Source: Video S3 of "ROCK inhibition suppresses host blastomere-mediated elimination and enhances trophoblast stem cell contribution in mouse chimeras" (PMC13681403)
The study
The authors microinject about 10-15 cultured mouse stem cells into 8-cell mouse embryos (B6D2F1 hosts), follow the donor cells as the chimeric embryos develop, and test drugs acting on the cytoskeleton, signalling or cell survival.

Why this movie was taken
It is the drug-treated counterpart of an untreated control movie. Several chimeric embryos are filmed live in one field on a confocal microscope. Green: GFP-labelled donor trophoblast stem cells (TSCs). Magenta: F-actin (a live actin dye, SPY650-FastAct, is listed in the methods). By file order, the embryos are in the ROCK inhibitor Y-27632 (2-10 µM in the methods); no treatment is printed in the frames, so the condition is not certain and this could be the control. The printed clock covers 0 to about 2 h 7 min; the methods give one image every 40 s. Scale bar 20 µm. Single panel.

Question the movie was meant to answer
With ROCK inhibited, what do F-actin and the donor cells do where donor and host cells touch, and where are the donor cells over time?

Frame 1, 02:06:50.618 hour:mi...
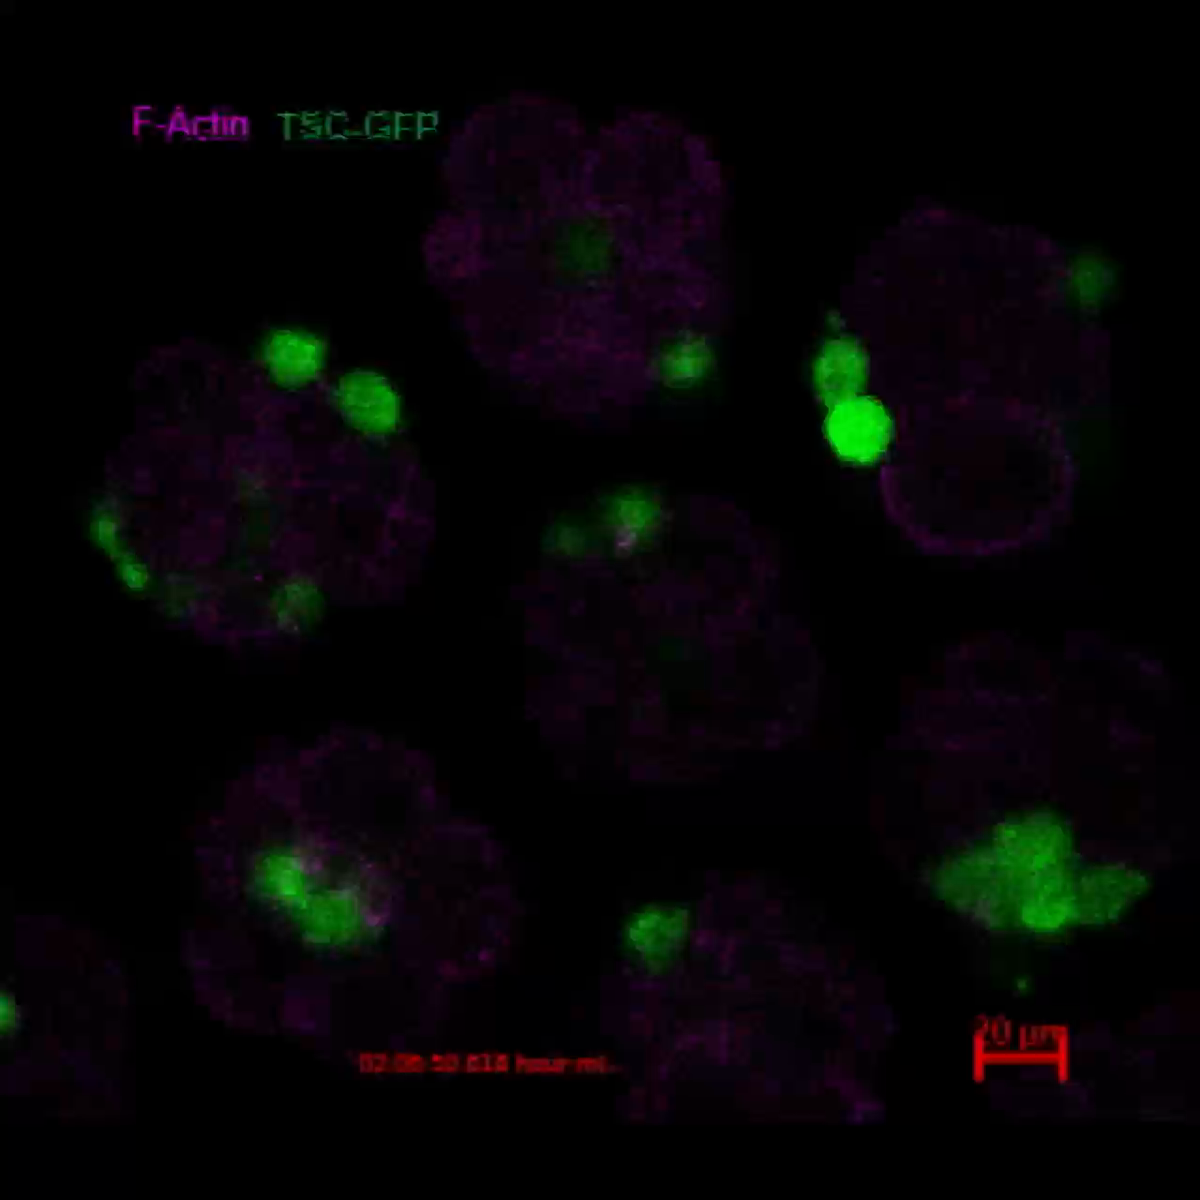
These are chimeric mouse embryos. The large cells are host blastomeres injected at the 8-cell stage, and the small GFP-positive cells are donor trophoblast stem cells (TSCs). Blastomeres normally compact by combining E-cadherin adhesion with contractile actomyosin, which flattens them together and can move cells inward or outward. ROCK sustains that contractility by promoting myosin light-chain phosphorylation. If Y-27632 is present, as the file order suggests, the movie tests whether donor-host contacts still build F-actin and whether that contractility positions the donors.

The clock already reads 2 h 06 min, so this is a late state, not the starting arrangement. Hosts keep lobed outlines with distinct blastomeres, so compaction looks incomplete, and their cortical F-actin is faint. Many donors sit rounded on embryo surfaces, singly or in pairs, suggesting limited adhesion to the host. In the lower-left embryo, however, two donors lie among the blastomeres, with modest F-actin patches beside them, probably at donor-host contacts or in the donors' own cortex. The lower-right embryo holds an angular, spread donor cluster against its blastomeres, consistent with broader adhesion. Dimmer donors may lie outside the focal plane. One frame cannot show whether the outer donors were expelled or never entered.

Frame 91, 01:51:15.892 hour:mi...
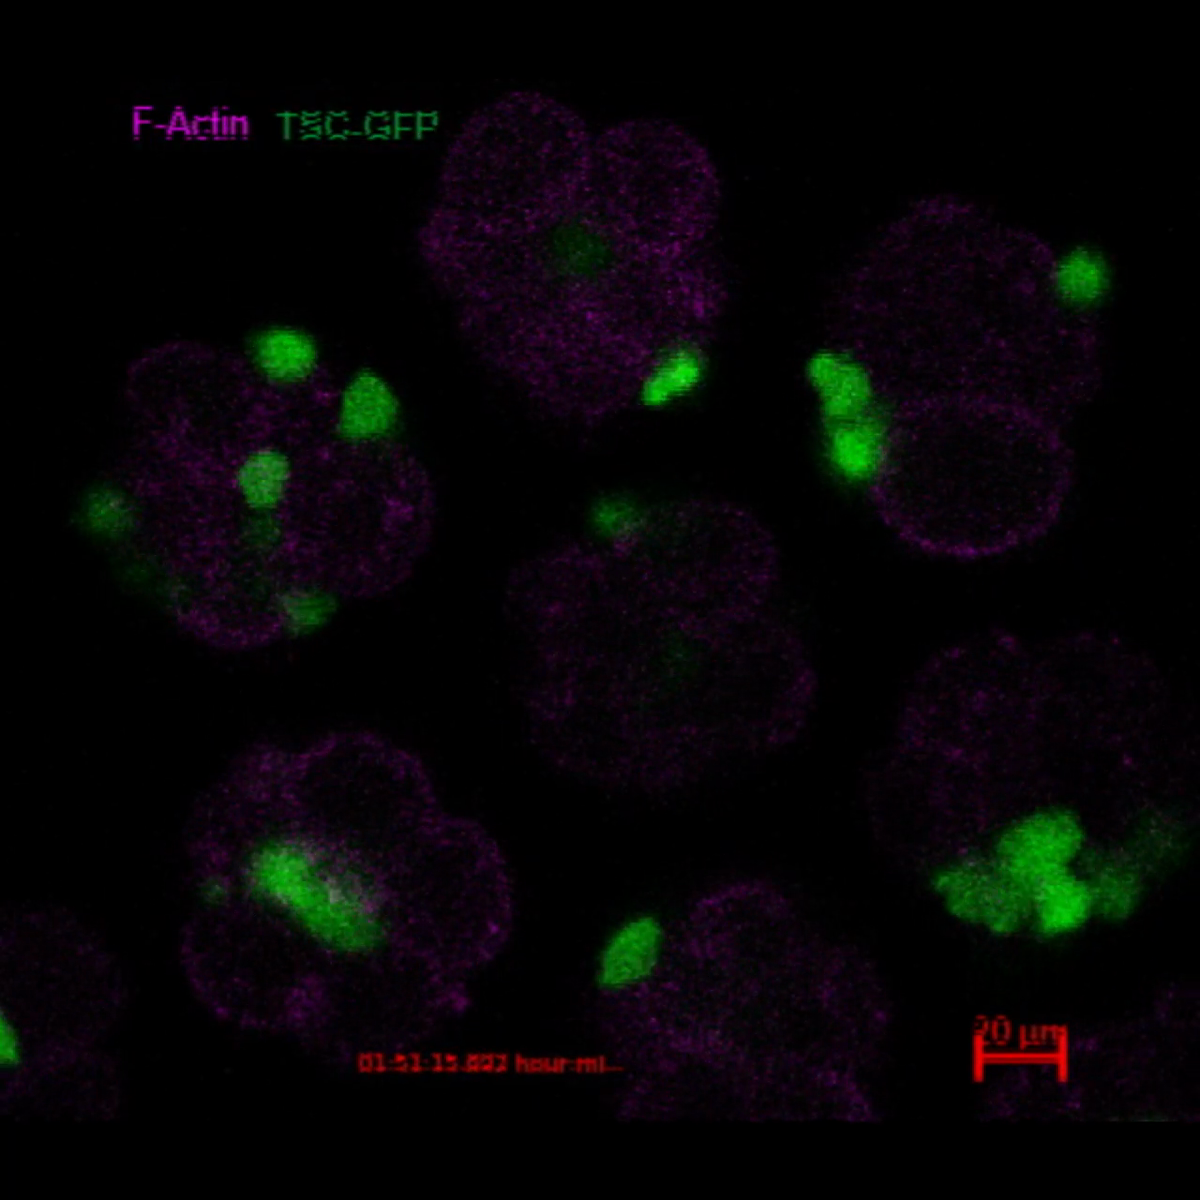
The printed clock runs backward, from 02:06 to 01:51, so the movie appears to be reversed and the current frame is the earlier state. I describe events in clock order.

Over these 15 minutes, the donor TSCs change shape and local contacts more than their overall position. At 01:51, the lower-right cluster consists of distinct rounded lobes. One comes away by about 1:58 and rejoins by about 2:02 as the outline turns angular, while the cluster's GFP area ends where it began, near 790 µm². These donors are therefore breaking and remaking contacts with one another, not spreading further over the host. Donors beside the top, upper-right and bottom embryos go from elongated or irregular to rounder, so the surface rounding I linked to poor adhesion is partly a transient shape. The donor between blastomeres in the left embryo fades after about 01:56, probably leaving the focal plane, since no exit path is visible.

The lower-left donors stay among blastomeres with F-actin persisting beside them, so that interface seems stable. Host blastomeres stay lobed, without further compaction. That fits weak contractility, but 15 minutes is too short to demonstrate ROCK inhibition.

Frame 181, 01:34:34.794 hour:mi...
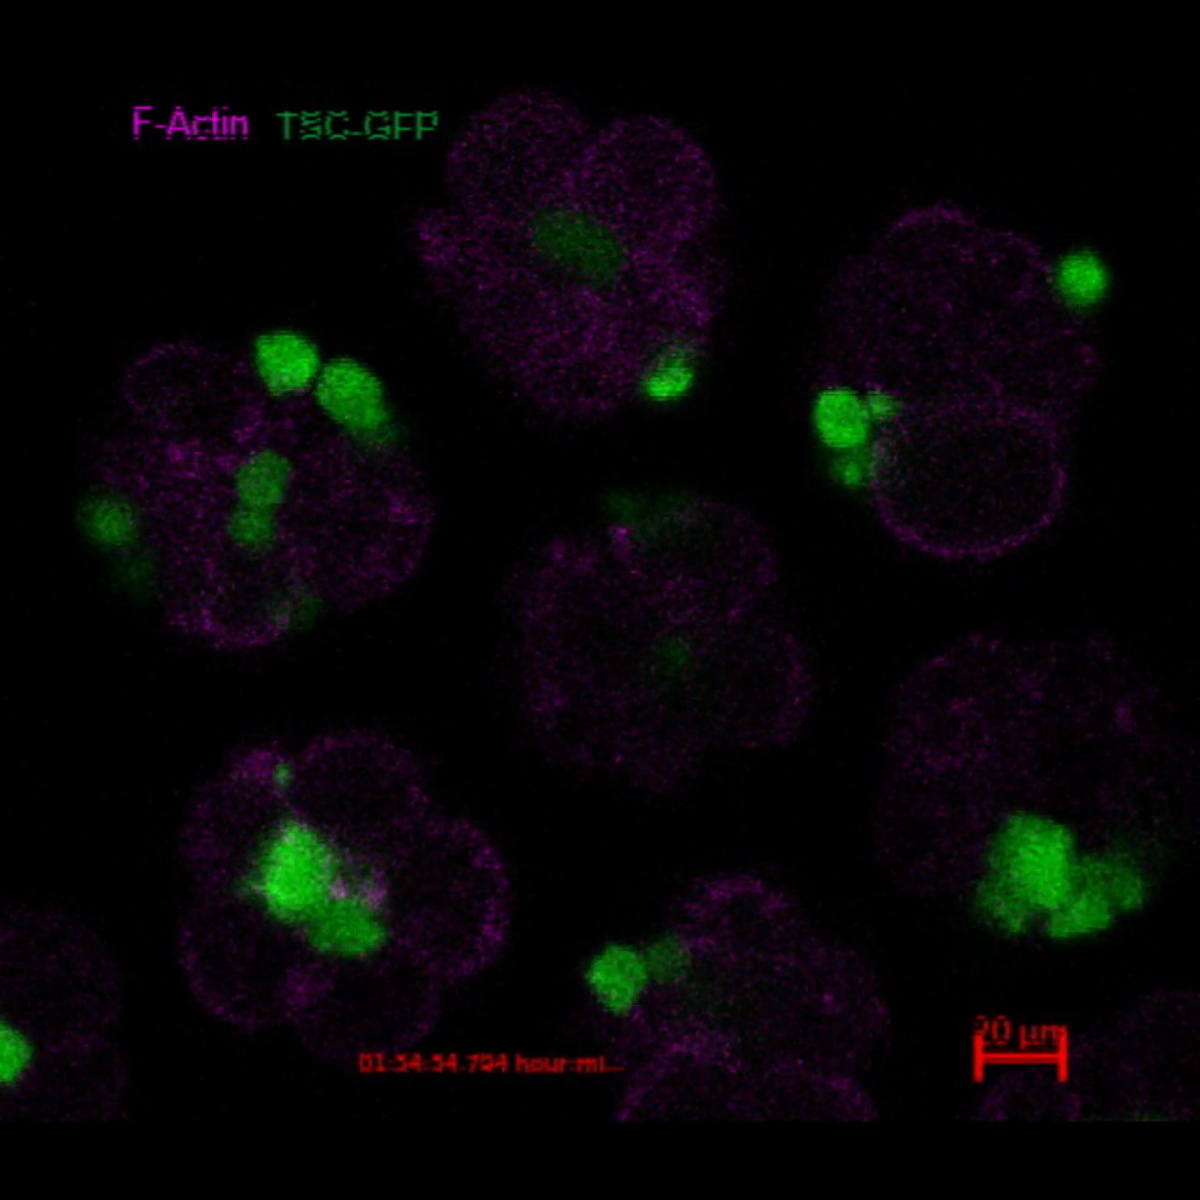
In clock order, from 01:34 to 01:51, the donor TSCs keep remodelling their shapes and mutual contacts without a clear net move into or out of the embryos. The lower-right cluster is most compact near 1:42 and then loosens into spread lobes, so its donor-donor contacts open as readily as they close. Two surface donors on the left embryo begin nearly touching and end apart, which also suggests weak donor-donor contacts.

In the lower-left embryo, the donors stay lodged between blastomeres and go from rounded to elongated, while F-actin persists beside them. This interface is probably maintained as the cells deform, though its actin could belong to donor or host. The lower interior donor in the left embryo dims, probably by leaving the focal plane.

Beside the upper-right embryo, small GFP-positive pieces at 01:34 could be blebs, fragments or out-of-plane cells. Host lobes barely change, so the blastomeres still show no progressive compaction.

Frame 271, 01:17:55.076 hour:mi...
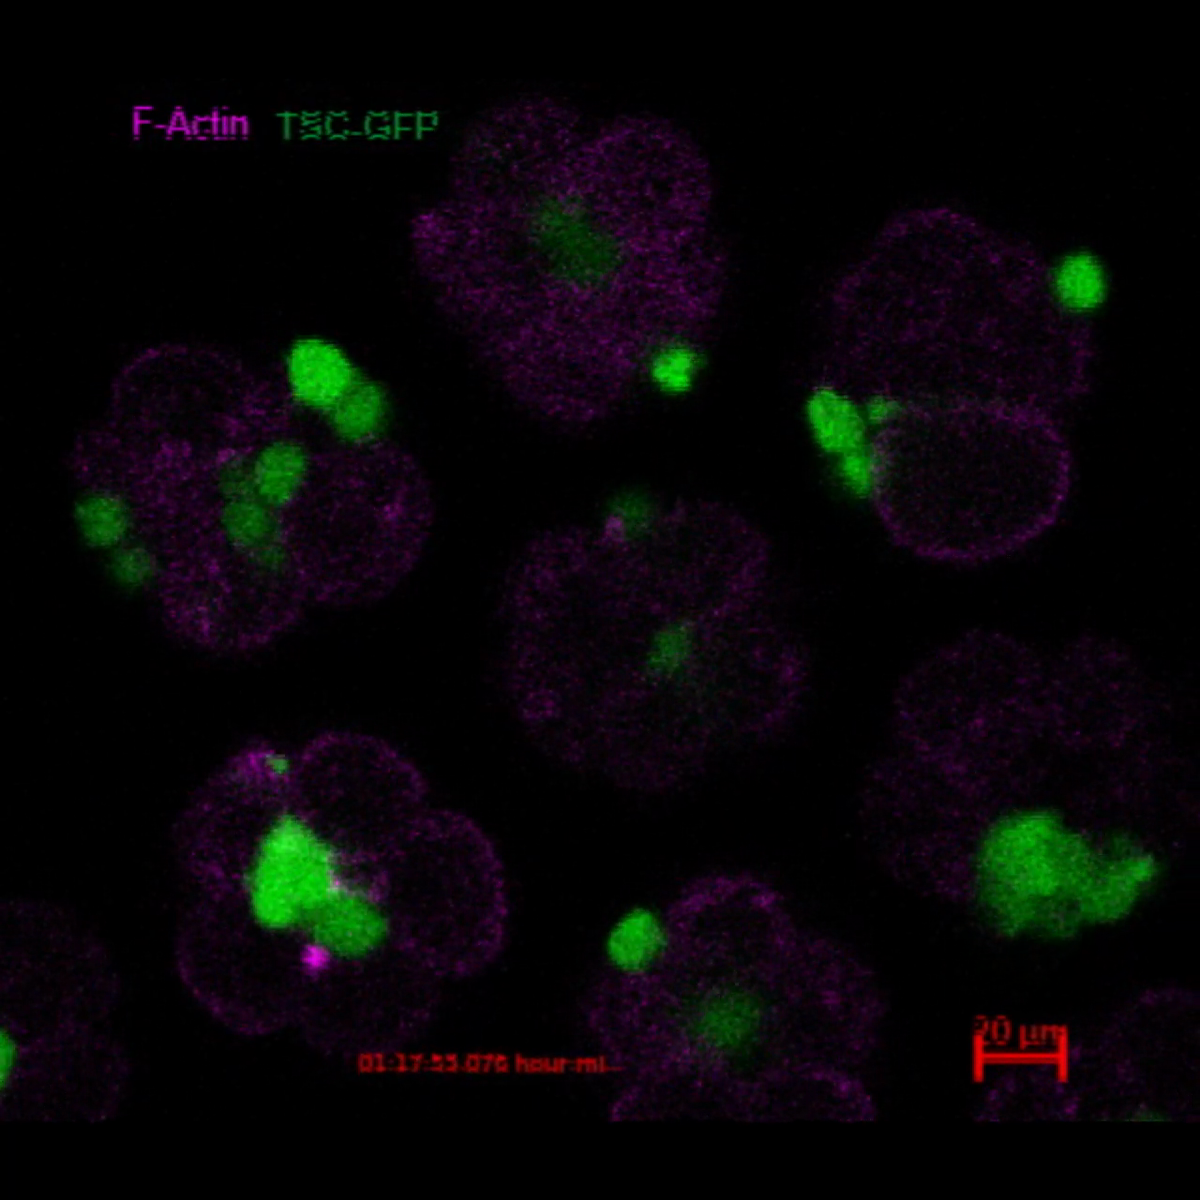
In clock order, from 01:17 to 01:34, F-actin beside the donor TSCs fades at one site and holds at others. In the lower-left embryo, a bright, compact F-actin spot below the two donors loses most of its signal between about 1:18 and 1:28, drawing out along the cleft between two host blastomeres before only a faint patch is left. F-actin in the notch between the donors persists. The spot may be a local contact or cortical patch disassembling, a division remnant, or a body wedged in that cleft and leaving the focal plane, which would best explain its change of shape. A smaller F-actin spot beside the surface donor on the central embryo also lasts, though it weakens. If ROCK is inhibited, some actin evidently still accumulates near donors, though its owner is unresolved.

On the left embryo, the touching surface donors begin to separate, supporting weak, reversible adhesion. Beside the upper-right embryo, an elongated two-lobed donor group rounds up. The lower piece I considered a possible fragment was larger earlier, so an out-of-plane cell or lobe is likelier. The bottom embryo's interior donor fades without a visible exit. Host blastomeres remain lobed.

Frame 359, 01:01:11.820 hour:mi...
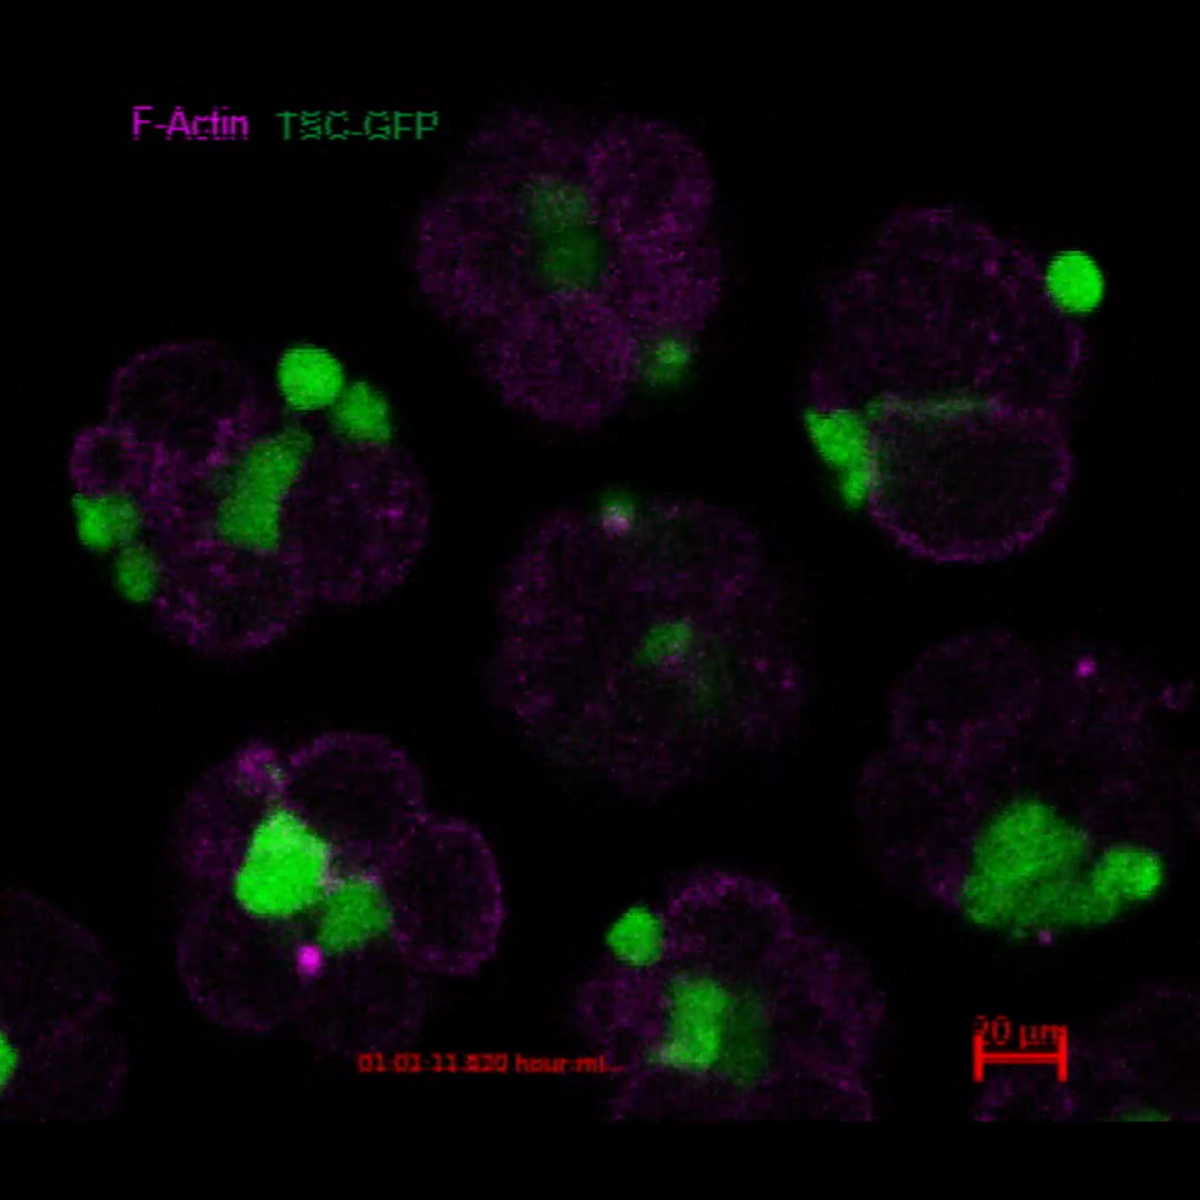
In clock order, from 01:01 to 01:17, interior donor TSCs lose signal in place in several embryos at once, which fits the focal plane drifting off them better than exit or retraction. The bottom embryo's angular interior donors dim where they lie, the central embryo's interior donor nearly disappears, and in the left embryo an elongated interior mass dims and resolves into rounder lobes without leaving. In the upper-right embryo, a thin GFP-positive line runs roughly 30 µm along the interface between two large blastomeres and fades until only a short piece remains near the surface donors. It could be a withdrawn process, but the edge of a flattened donor leaving focus is at least as likely. Elsewhere, ROCK inhibition often favours long protrusions by lowering contractility, but this one faint line cannot establish that here.

In the lower-left embryo, the F-actin spot beside the donors stays bright for all 16 minutes, so it is a long-lived structure. Notch F-actin also persists while the hosts stay lobed.

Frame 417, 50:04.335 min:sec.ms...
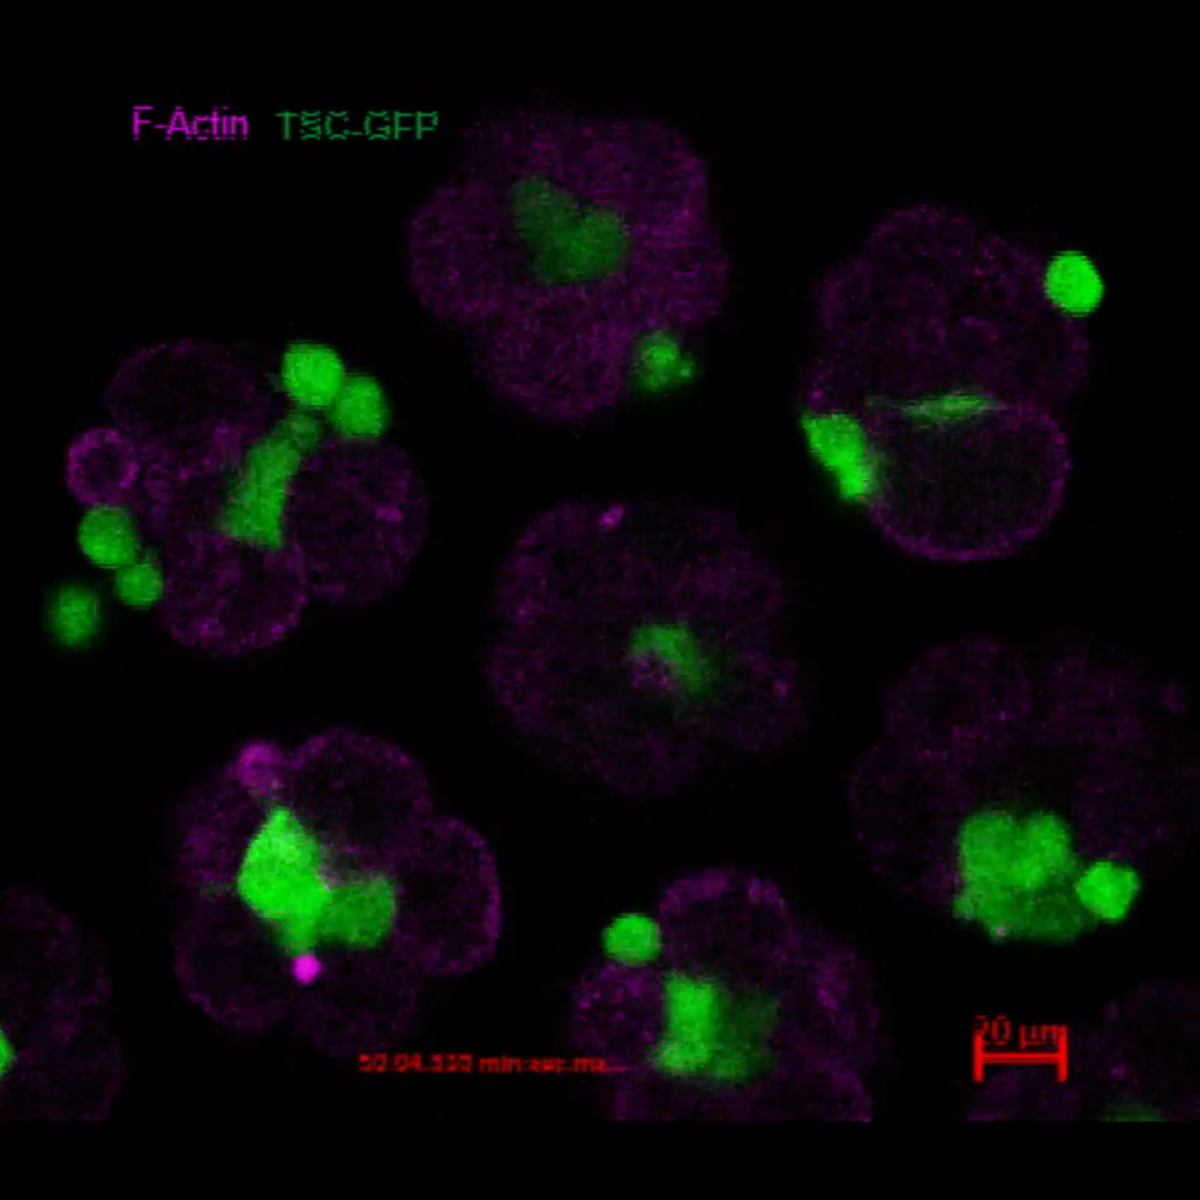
In clock order, from 50 min to 01:01, the donor TSCs spread onto one another. In the lower-right embryo, separate rounded lobes blend into a broader mass by about 57 min, while the outlying donor turns from round to angular and joins it, consistent with reversible donor-donor adhesion. In the left embryo, a small lobe at the end of the interior donor also merges into the cell body.

F-actin gathers beside donors only at discrete sites. In the lower-left embryo, a donor begins tapered toward the bright F-actin spot, then rounds back while the spot stays put; it may mark a donor-host contact or a division remnant. In the central embryo, an F-actin patch about 10 µm across, roughly three times the host level, lies against the interior donor until about 58 min, and a surface spot is already bright before donor GFP appears beside it at about 58 min. In the lower-right embryo, another spot emerges at about 56 min away from the visible donors, so not all such actin marks their contacts.

The GFP structure between the upper-right blastomeres starts as a bright spindle away from the surface donors, then thins, further favouring a flattened donor leaving focus. Hosts remain lobed.

